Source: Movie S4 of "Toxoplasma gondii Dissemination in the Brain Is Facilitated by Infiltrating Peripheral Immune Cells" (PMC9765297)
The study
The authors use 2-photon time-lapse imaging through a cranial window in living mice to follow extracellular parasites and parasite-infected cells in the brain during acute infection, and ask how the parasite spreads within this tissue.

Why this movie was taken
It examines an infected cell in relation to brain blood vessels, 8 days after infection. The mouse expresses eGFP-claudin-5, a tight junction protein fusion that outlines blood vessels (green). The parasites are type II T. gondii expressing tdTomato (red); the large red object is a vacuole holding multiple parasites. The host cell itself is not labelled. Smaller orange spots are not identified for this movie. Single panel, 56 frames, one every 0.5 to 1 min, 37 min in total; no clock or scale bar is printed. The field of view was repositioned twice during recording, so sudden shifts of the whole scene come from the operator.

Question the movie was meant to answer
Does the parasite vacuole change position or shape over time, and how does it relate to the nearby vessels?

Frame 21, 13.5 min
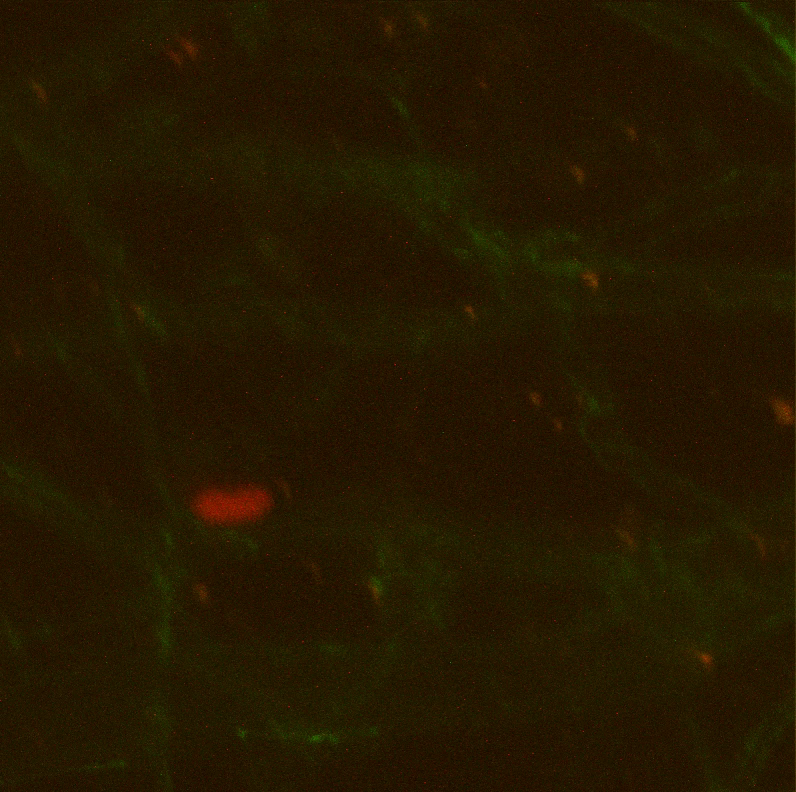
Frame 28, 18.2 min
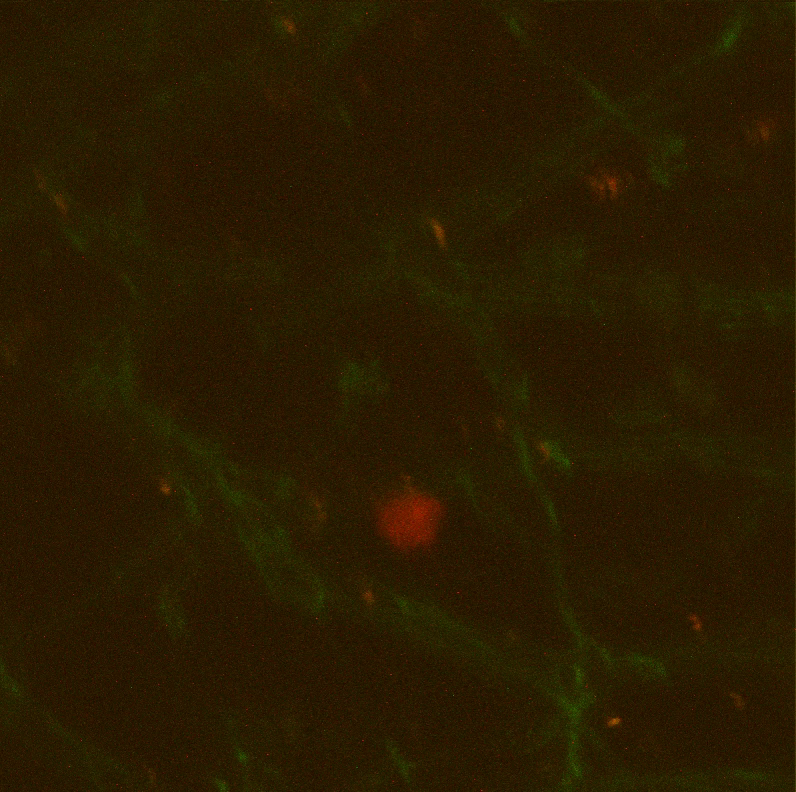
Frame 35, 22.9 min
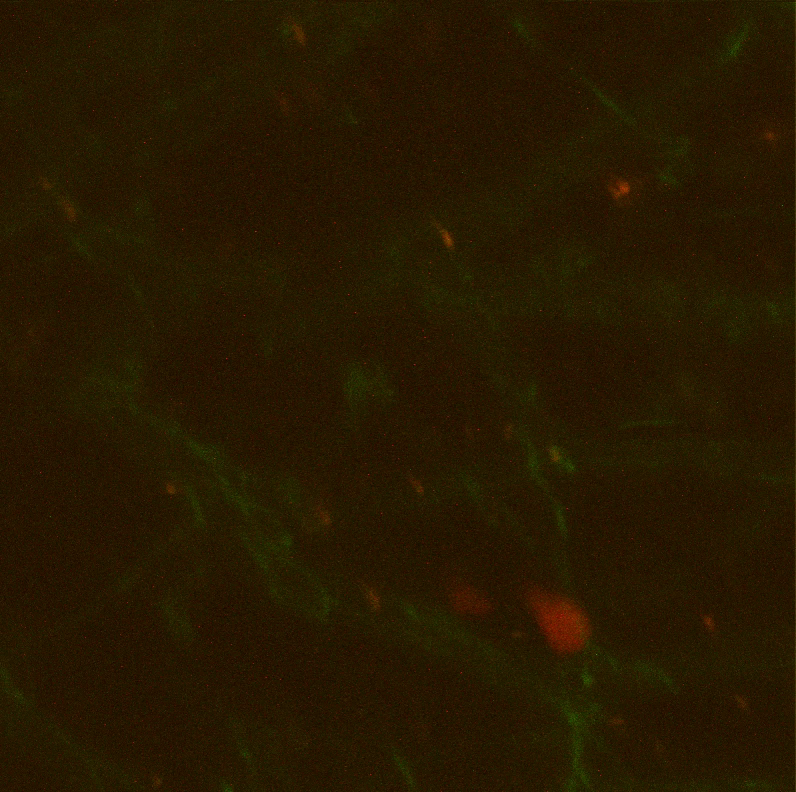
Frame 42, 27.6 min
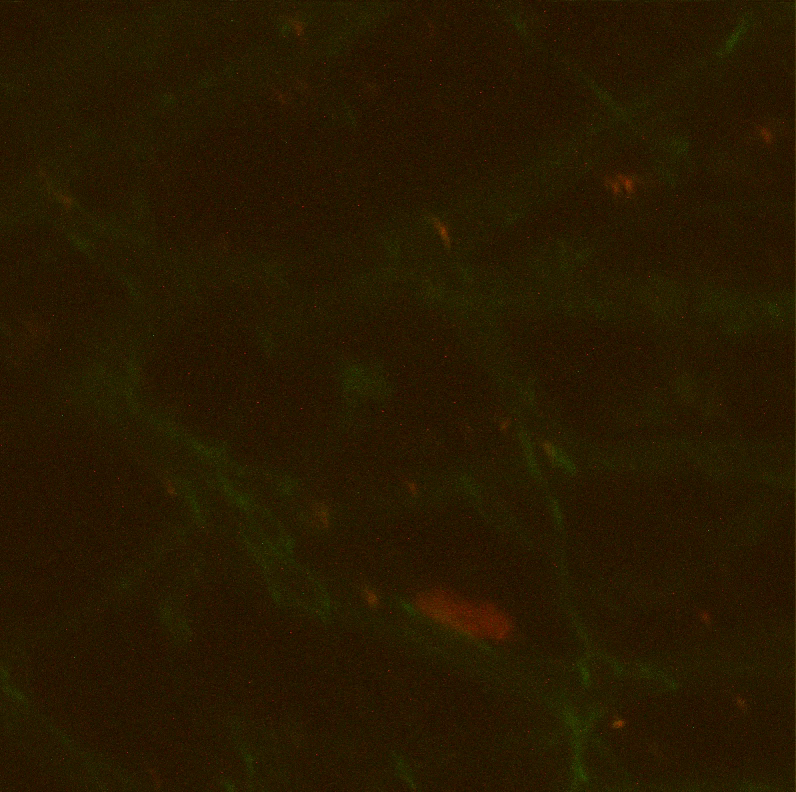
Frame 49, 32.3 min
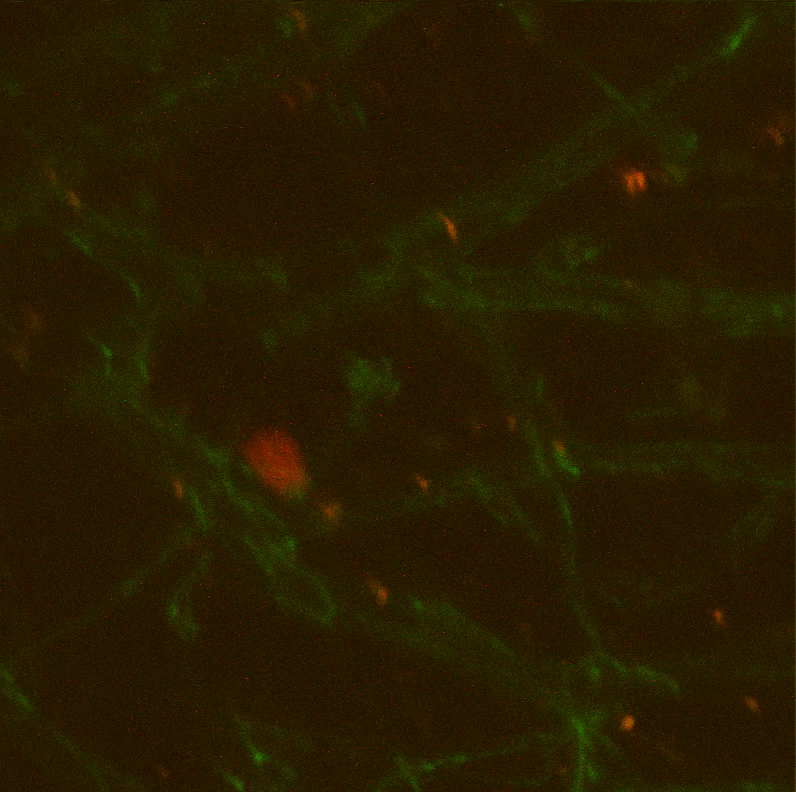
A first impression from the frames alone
A small parasite patch seems to separate, waits, and is taken back. Seen: at 22.2 min the tail bends and continues as a very dim streak; at 22.9 min a dim patch lies apart; by 24.2 min it is nearer the main mass, at 24.9 min it abuts it across a dark cleft, and by 26.2 min there is one body, which then moves off toward the patch's former place. Inference: the faint streak before separation suggests a thin or out-of-focus bridge inside one stretched host. Alternatives are a second infected cell meeting the first, or a host fragment being recaptured. The last two would matter for spread, since they would be cell-to-cell contact or transfer in living brain.

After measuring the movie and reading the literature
Travelling parasite cargo splits briefly, then becomes one
In a living mouse brain, a small part of one travelling clump of Toxoplasma parasites looked separate from the rest for two frames and then joined it again; one stretched host cell holding both parts is the likeliest cause, but the host cell could not be seen.

Toxoplasma travels through the infected brain inside migrating host cells. In this movie only the red parasites are seen; the host is not labelled. The question is whether part of the cargo left its carrier and was taken back.

What is seen is one event in one cargo. In frame 33 a bright front trails a narrow tail. In frame 34 the tail bends into a dim streak that is still joined. In frames 35 and 36 a dim patch, 13-14% of the red signal, lies apart across 21-27 pixels, roughly 4 um. In frame 37 a faint thread links the two, and by frames 39-40 there is one body. A detector found a separate red piece near the cargo in only these 2 of 54 measurable frames. Drift, saturation and repeated frames do not explain it. The first reader's picture needs one correction: the patch is not the old tail left behind, because its site was empty until frame 34.

What is untested is the cause. A host label or the original z-stack would be needed, and neither is available. I infer one stretched host cell holding parasites in two places, at about 72%. Continuity in frames 34 and 37 supports this, as do joined lobes in other frames, although the detector confirms only two cleanly (2 and 14) and misses several I see by eye. Two results do not help it. No bridge is detectable in frames 35-36 after halo correction. The main mass did lose about what the patch held, but drops that large occur in 6 of 40 steps, so this does not separate one host from two. A second infected cell rising from another depth remains possible at 14%, and true detachment with recapture or uptake at 9%.

It was not repeated: 0 of 5 other movies shows it, and only Movie S3 is a fair comparison.

The source paper prints the event. The 3.5 min panel of Fig. 3G shows the patch beside the main mass. Its text does not comment on this, but for Movie S3 it says vacuoles became highly distorted with changing parasite configuration. All five figures were viewed. Outside it, dendritic cells in vitro extend and retract competing protrusions, and infected ones move in an amoeboid way. Searches found no report of a cargo parting and rejoining in brain, which is weak evidence of absence.

The finding is a real observation of a probably ordinary kind, shown but not described.

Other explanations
Probabilities are exclusive and sum with the 72% above to 100%.
1. A second infected cell, or part of one, rising into view and meeting the first: 14%. For: site empty before, real gap, and signal bookkeeping cannot exclude it; infected cells in the paper's tracks move tens of um in depth (Fig. 2B). Against: continuity with the tail in frame 34, and nothing leaves after frame 40.
2. A host fragment with parasites that truly detached and was recaptured: 7%. For: the gap reaches noise. Against: quick return; joined lobes recur. Dendritic cells break into motile pieces when microtubules or Lfc are disturbed, no such disturbance is known here.
3. Free parasites leaving and returning: 3%. Against: free parasites average 1.37 um/min.
4. Uptake of the patch by another, unlabelled cell or a phagocyte: 2%. Untestable here.
5. Noise, drift, display, repeated frames or scan timing: 2%. Against; the patch holds still for two frames.

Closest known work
Nearest: PMC9765297 (source, opened). Same event, printed in Fig. 3G; general distortion of carried vacuoles stated. Left as new: only the measured separation and rejoining, in 1 event.
PMC7265309 (opened, passages): migrating dendritic cells extend several protrusions and retract all but one; they rupture into motile pieces when microtubules or Lfc are disturbed. Differs: in vitro, labelled cells, no parasites.
PMC4583262 (opened, passages): Toxoplasma-infected dendritic cells move in an amoeboid way in collagen. Differs: in vitro, rounded cells; no separating cargo in the passages read.
PMC7390642 (opened, passages): zebrafish Toxoplasma-macrophage time-lapse; no separated and rejoined cargo in the passages read.
Not opened, titles and abstracts only: PMC2700268, PMC4446200, PMC5515940.

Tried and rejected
Signal conservation as proof of one host: rejected, since equal or larger drops occur in 6 of 40 steps. Hidden bridge: a first strip test gave 2-3 counts in the gap; halo subtraction left no clear bridge. Random-disc null in a check: spoiled by a bright spot from frame 33, not used; earlier frames at the same site are the control. Patch as an orange autofluorescent-type spot: rejected, its green is -1.3 to -1.4 against 6 to 8 for the orange spot in the same frames. Patch already present nearby: rejected for the imaged volume only. Repeats and drift: rejected.

